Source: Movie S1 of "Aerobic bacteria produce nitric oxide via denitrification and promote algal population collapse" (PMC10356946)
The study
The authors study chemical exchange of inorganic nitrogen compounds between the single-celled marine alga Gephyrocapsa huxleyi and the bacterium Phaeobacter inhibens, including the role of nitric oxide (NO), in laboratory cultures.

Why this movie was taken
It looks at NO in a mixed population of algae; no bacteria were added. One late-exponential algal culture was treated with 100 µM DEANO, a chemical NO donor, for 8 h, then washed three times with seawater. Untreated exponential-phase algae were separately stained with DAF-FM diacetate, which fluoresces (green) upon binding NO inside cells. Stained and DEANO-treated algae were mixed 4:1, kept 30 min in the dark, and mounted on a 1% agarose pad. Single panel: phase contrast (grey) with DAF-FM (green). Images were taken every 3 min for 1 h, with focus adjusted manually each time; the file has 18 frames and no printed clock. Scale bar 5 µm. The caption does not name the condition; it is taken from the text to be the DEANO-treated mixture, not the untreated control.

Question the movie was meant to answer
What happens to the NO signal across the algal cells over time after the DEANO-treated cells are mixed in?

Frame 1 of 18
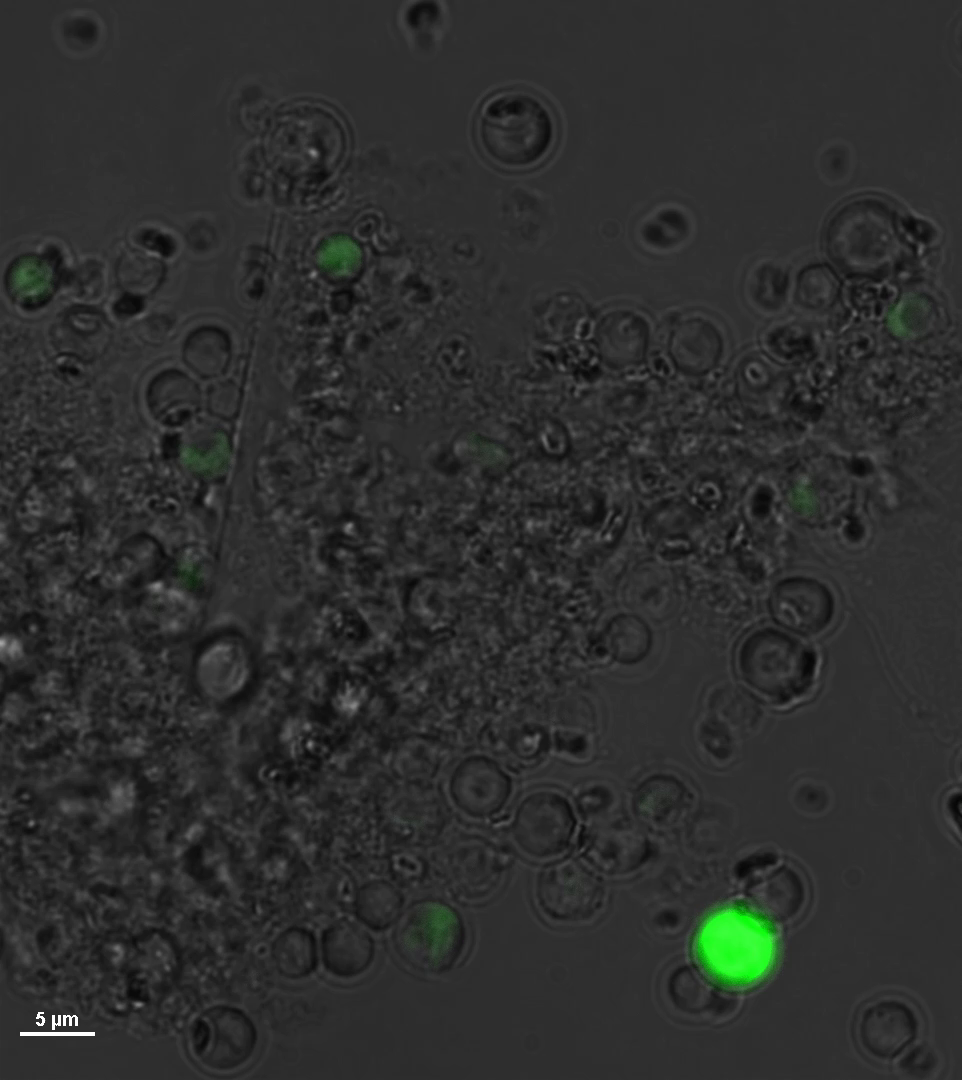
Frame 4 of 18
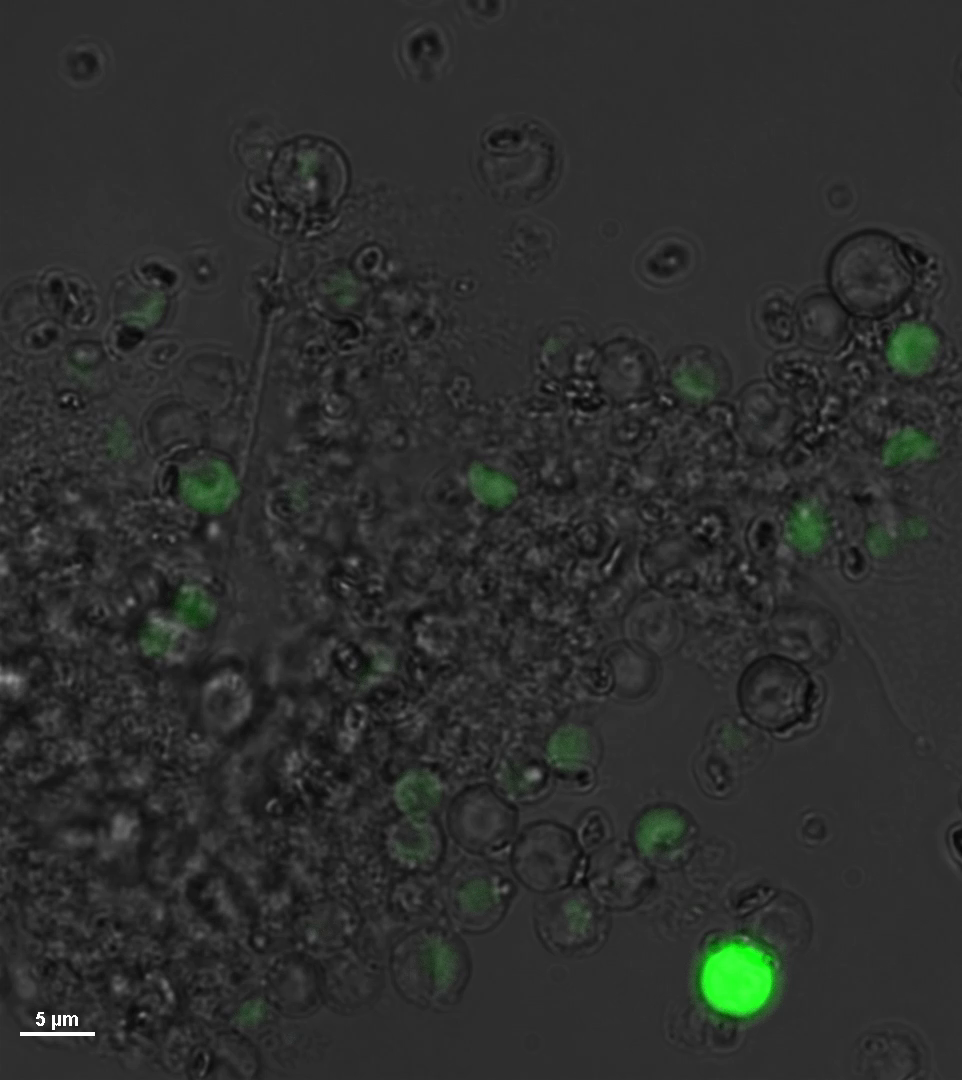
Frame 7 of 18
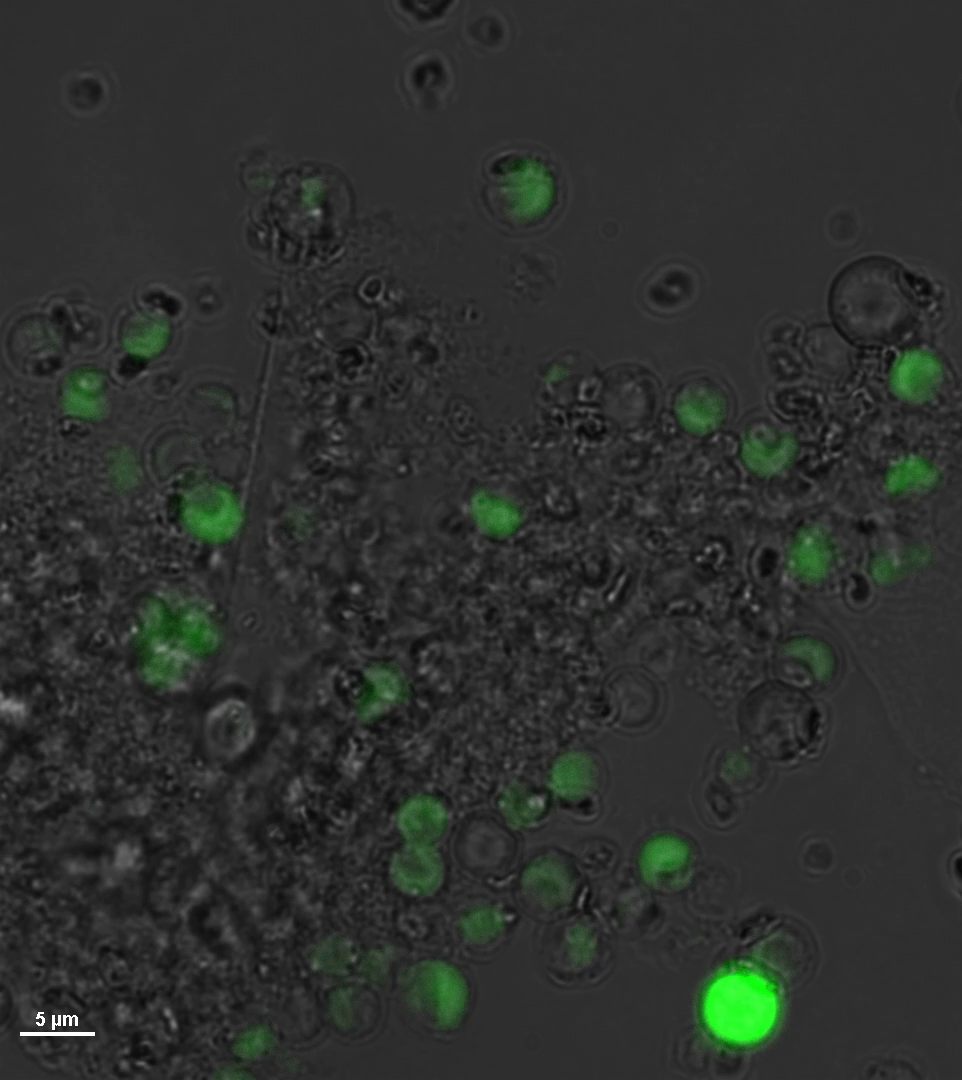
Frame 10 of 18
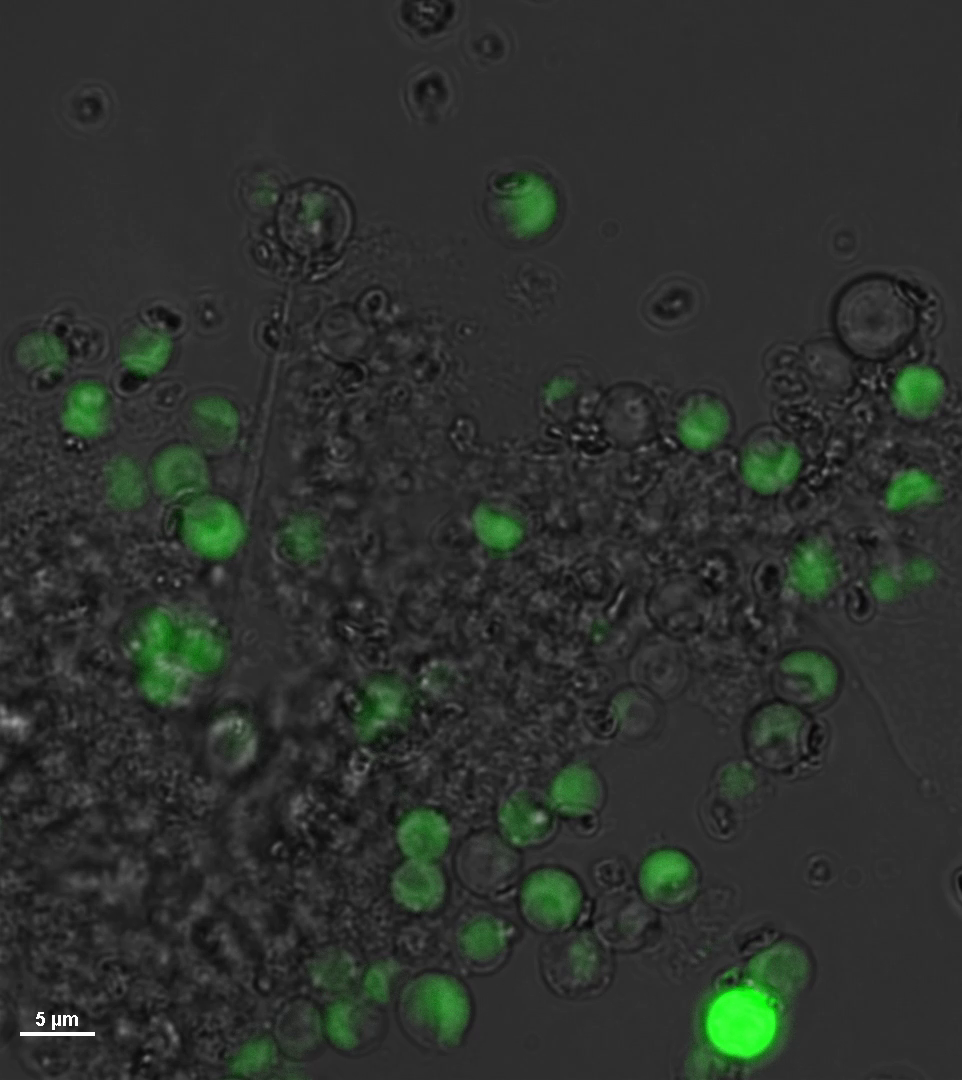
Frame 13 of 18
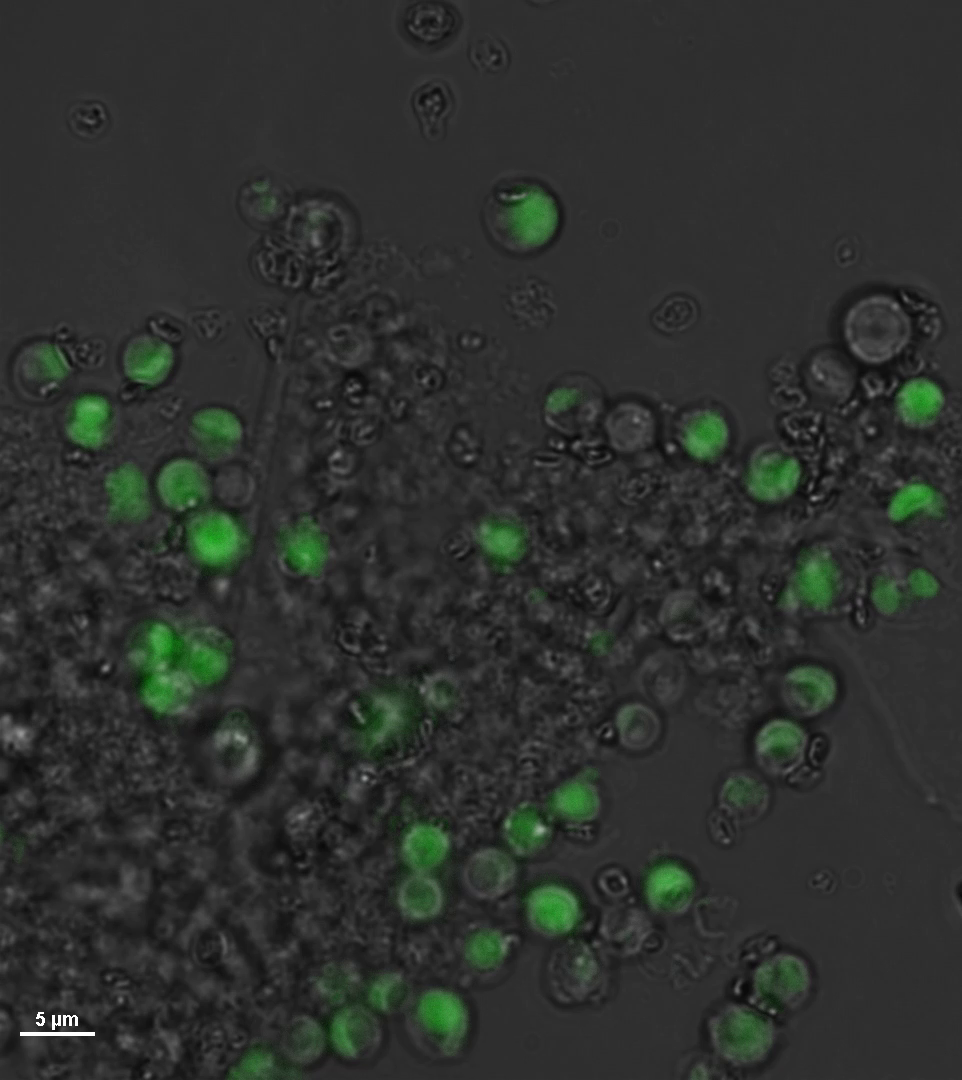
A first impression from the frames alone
Most of the response comes after imaging begins, not during the preceding 30 min of co-incubation. Seen: only about six algae are detectably lit in frame 1, after 30 min mixed in the dark, yet most of the others light up during roughly the first 27 min of imaging. Established: NO crosses this distance in seconds, and light can drive dye oxidation, nitrite photochemistry and photosynthetic or stress responses. Inference: the rise may be timed by light or mounting on agarose rather than by mixing. A slow induced response of about 30-60 min to the treated cells is the alternative.

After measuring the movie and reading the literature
Most algae light up during imaging
Of 46 algae that ever show the nitric-oxide dye signal, 7 are visibly lit when filming starts and 37 first become visible during the next half hour, but one movie without its control cannot say whether time since mixing, the imaging light, the mounting or the display cut-off sets that timing.

Algae stained with the NO dye DAF-FM were mixed with DEANO-treated, washed algae, kept 30 min in the dark, put on agarose and imaged every 3 min. The tests that would identify the cause (unexposed fields of the same age, varied exposure, the untreated time-lapse) are not available, so the cause remains open.

The timing itself is real. Of 46 algae that light up at some time, 7 are above threshold in frame 1, 25 in frame 4 and 43 in frame 10; 37 first appear in frames 2-10. Other thresholds give 34-37. Focus does not explain it: between similar-focus frames (2 and 8; 4 and 10) 42 of 42 tracked cells brighten, while late pairs do not. The claim covers cells that ever light up in one field. Cells that stay dark are present but were not counted.

One caution is essential. The green display is cut off at zero. Displayed signal in frame 1 is 5% of the plateau, but hidden signal could be larger.

What sets the timing? Cells cross one by one. Separate start times fit best over all frames and over nine similar-focus frames. The runner-up changes: over all frames it is a shared start at the first image; over similar-focus frames it is steady build-up since mixing under a high cut-off, nearly as good (3,482 against 2,989). Late cells also end dimmer (rho -0.63), as a hidden cut-off would give. This speaks against my first reading, and I raised that rival. Onset shows no relation to distance from the saturated cell, in a test that would usually catch a delay of six frames but not two.

The paper says DEANO-free controls showed no signal. If they were time-lapsed equally, light alone is unlikely. They do not test whether light triggers a mixture already primed by treated cells. Blue light does raise DAF-FM signal in human skin cells, perhaps partly through oxidants. In a different experiment, the paper's Fig. 3D, stained algae kept in the dark for 2 h still gained signal with an NO donor or with NO-producing bacteria, so imaging light is not required for the dye to respond.

My ranking is a slow, staggered response to treated cells (about 42%), hidden build-up since mixing (25%), a primed response timed by light or mounting (22%), then light alone or artefact. The first reader's light-or-mounting inference is possible but unsupported by anything specific here.

The paper already states that increasing numbers of cells light up. What is left is a count, a display caveat and a clear control: unexposed fields of the same mixture at 30, 60 and 90 min.

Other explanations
(1) Accumulation since mixing, hidden by the display cut-off, about 25% (raised after the a check fit). For: the cut-off is real; DAF-FM accumulates (established); SSE 3,482 vs 2,989 in similar-focus frames; later cells end dimmer (rho -0.63). Against: needs a floor of about 400 levels, several times the visible plateau (median about 58), with many cells just crossing it; a high floor also makes the model nearly as flexible as free onsets (inference).
(2) Mixture primed by treated cells (or DEANO leftovers such as nitrite or nitrosothiols) and triggered by light or mounting, about 22%. For: 37/46 first lit after imaging began; 470/24 nm excitation available on the microscope and used to image DAF-FM (the pairing is inference); blue light raises DAF-FM signal in skin cells. Against: one shared start at f0 fits worse than separate onsets in 36/42 cells; signal flattens while imaging continues, though used-up dye or bleaching could do that. The stated controls do not exclude priming.
(3) Light or mounting alone, about 8%. Against: stated dark controls, if time-lapsed equally (not shown).
(4) Focus or display change, about 3%. Against: similar-focus pairs, 42/42 rising; constant background.

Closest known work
PMC10356946 (source, opened): the same rise in the same movie, read as propagation. Left as new: only the count of 7/46 lit at the start and 37/46 first lit during imaging, and the caveat on timing.
PMC11504005 (passages opened): nearest for the light rival; 455 nm light raises DAF-FM signal in human skin cells, and the authors warn that ROS may contribute. Same dye and similar colour; different organism and dose, no treated neighbours.
PMC6461841 (passages opened): DAF-FM in E. huxleyi under virus infection, flow cytometry after 45 min in the dark; same alga and dye, no cell-to-cell time-lapse in the passages read.
PMC4496347 (passages opened): NO signals in bystander cancer cells return to baseline within 90 s; different probe (CuFl, which unlike an accumulating dye can fall) and system.
Diatom precedent (source ref. 48): not opened; the id I tried (PMC1370914) is not in the open collection.
PMC9357077: abstract only; a DAF-FM-related compound in Aspergillus.

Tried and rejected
Focus as the cause: rejected by similar-focus pairs.
Display rescaling or duplicate frames: background constant, no identical frames.
Spread from the saturated cell: onset vs distance rho 0.03, p 0.87; nearest neighbours not more alike than chance, p 0.24. Known-positive check: an added gradient across the field of 9 frames is detected in 100% of simulations, 6 in 93%, 4 in 68%, 2 in 21%. So a strong delay with distance is unlikely; a delay of up to about 4 frames (12 min) is not excluded.
Shared start at f0: worse than separate onsets in both fits, not excluded with variable lag.
Shared start at mixing under a floor: I first called it clearly poorer from the all-frame fit, where floors above 200 were not tried; the similar-focus fit with floors up to 800 nearly matches separate onsets, so this is withdrawn.

